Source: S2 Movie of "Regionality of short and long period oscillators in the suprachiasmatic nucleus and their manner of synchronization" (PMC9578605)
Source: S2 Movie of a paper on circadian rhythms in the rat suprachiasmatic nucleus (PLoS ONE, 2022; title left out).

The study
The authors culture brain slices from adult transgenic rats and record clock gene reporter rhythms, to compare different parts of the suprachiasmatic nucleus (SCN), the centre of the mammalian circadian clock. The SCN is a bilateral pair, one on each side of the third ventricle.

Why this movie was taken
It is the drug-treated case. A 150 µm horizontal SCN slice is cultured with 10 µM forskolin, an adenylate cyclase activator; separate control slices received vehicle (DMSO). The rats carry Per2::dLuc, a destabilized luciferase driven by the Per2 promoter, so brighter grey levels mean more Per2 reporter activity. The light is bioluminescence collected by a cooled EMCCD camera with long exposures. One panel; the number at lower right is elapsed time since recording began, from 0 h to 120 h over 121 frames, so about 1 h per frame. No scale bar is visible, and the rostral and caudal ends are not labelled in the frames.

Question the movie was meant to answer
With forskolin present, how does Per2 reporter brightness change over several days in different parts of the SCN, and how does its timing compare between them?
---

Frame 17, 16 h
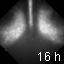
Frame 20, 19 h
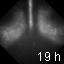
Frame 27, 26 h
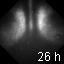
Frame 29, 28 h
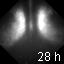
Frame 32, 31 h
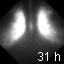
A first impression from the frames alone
A phase step recurs at one fixed place, suggesting a compartment border rather than a smooth gradient. During each falling phase (16-17, 37-38, 58-61, 82-89 and 106-112 h) the dimmed early end meets still-active tissue along an abrupt edge. By eye this edge returns to nearly the same tissue level in every cycle and hardly moves for several hours (82-89 h). A smooth phase gradient should make the edge glide along the band. In the other nucleus the transition is more gradual. The notes describe a gradual retreat and do not explain this standing edge. It may mark two neuron populations with different periods or weak contact between them (inference).

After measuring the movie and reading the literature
Standing daily edge: brightness plus a timing jump
In one forskolin-treated rat clock slice, an edge returns daily at one place in one nucleus; most of it is a fixed brightness difference, but a small, growing timing jump may lie there too, between short- and long-period zones the authors had already mapped.

What could not be tested comes first: there is one forskolin movie, no staining and no raw data, so neither repetition under the drug nor the cause of the edge can be settled. One check also went against my first draft and is included.

The suprachiasmatic nucleus holds many clock neurons that normally agree on a period. Forskolin loosens this, and here the caudal-medial tissue runs ahead of the rostral-lateral tissue. The reader saw an edge returning to one level of the right nucleus and proposed a compartment border.

The edge is there. It lies at rows 19-21 in 44 of 51 falling-phase frames, but in cycle 2 in only 2 of 8, missing the reader's 37-38 h. It is absent at those rows on the left, and inside both nuclei of the untreated movie.

Much of it is a fixed brightness difference. The light rises across row 20 in 120 of 121 frames. With phase made uniform, a rebuilt movie keeps the edge in 31 of 36 frames, at about two-thirds to four-fifths of its slope; with linear phase, 29 of 36. Smoothing the brightness instead keeps it in 25, 12 or 0 of 36 depending on the filter, so this test is soft. Along the direction in which phase changes fastest, mean light is nearly flat, so brightness is not the whole story there.

The timing does not stand still: after normalising brightness, the falling front glides in 6 of 6 tracked phases. The full phase change is about 10 pixels wide on both sides, while a synthetic clean step measures 3 pixels. But the right side has a sharp core. A step growing 1.3, 2.3, 3.4 h in overlapping windows, plus a ramp, fits slightly better than a short ramp; at this blur the two cannot be told apart. The left is graded or undecided. An amplitude dip on the right agrees with blurring across such a core.

So the reader's idea is partly right: a sharp interface may carry part of the phase change in this one nucleus, yet the stillness of the edge is mostly brightness and is not proof of it. That the tissue contains short- and long-period regions is the paper's own result (Fig 3E; S2B). Sharp phase regions are known from mouse slices under long days. New is only the measured sharpness and brightness component. Weak contact and cell identity remain untested.

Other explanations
(1) A sharp compartment border in the right nucleus, carrying part (about 1-3.5 h) of the phase change on top of a ramp: about 35% (can hold together with the brightness contour). For: stable fitted site in 3/3 overlapping windows, growing size, BIC about +4, predicted amplitude dip (0.85 of full at sigma 1.5) similar to the observed dip (38.9 to 29.8 to 36.8). Against: indistinguishable from a ramp of about 2 px; left side graded or undecided; window fits overlap; front glides.
(2) One clean step accounting for the entire change: about 5%. Against: 10-px width versus 3.0 px for a synthetic step; relative amplitude 0.80-0.97 of arc value against 0.46-0.65 for linear mixing. Escape: scatter of sigma about 5 px or an oblique border in the 150 µm depth could widen a step to 9.6 px, but predicts an amplitude ratio of 0.69.
(3) Pure linear gradient: under 5%; logistic beats linear on both sides, SSE 1.1 vs 10.3 and 0.6 vs 5.6.
(4) Compression, saturation or drift creating the right edge: about 3%; late frames barely saturated and row 20 is no 8-px block border. No drift seen by eye, not registered.
(5) Weak contact or a fibre tract: untested.

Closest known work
Nearest: PMC9578605 (opened, source): same preparation, maps of short- and long-period regions under forskolin. Same: two regions with different periods and growing phase difference. Left as new: only the measured sharpness of the transition in one nucleus and its brightness component.
PMC5557852 (opened, passages): mouse horizontal slices, 'sharply demarcated three regions' in the acrophase map under long days. Same: sharp regional phase borders. Differs: mouse, photoperiod, no drug.
PMC3017566 (opened, passages): adult mouse coronal slices; phase differences not systematically tied to period or brightness. Differs: coupled, no drug.
PMC3162606 (opened, passages): rat slice phase waves, with heterogeneous periods and coupling in the model. No forskolin.
PMC9203024 (opened, passages): SCN network model, core and shell. No border.
PMC8431825, PMC4759822, PMC10465001: search listings only. Koinuma 2013 and Sujino 2018: known only as cited by the authors.

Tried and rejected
My first draft said the phase step was not there; the step-plus-ramp fit went against that on the right, so the claim was narrowed. Raw steepest-edge tracking along the normal line locked onto the outer border and was not used. Single-cycle phase fits too noisy. Chord test in the control slice discarded (line begins outside the nucleus). Left raw edge positions near rows 16 and 24 discounted (8-px block borders). Brightness-smoothing rebuild kept only with its filter dependence. Saturated first cycle not used for phase. Synthetic results for an 8 h step were cut off in the output and are not used.

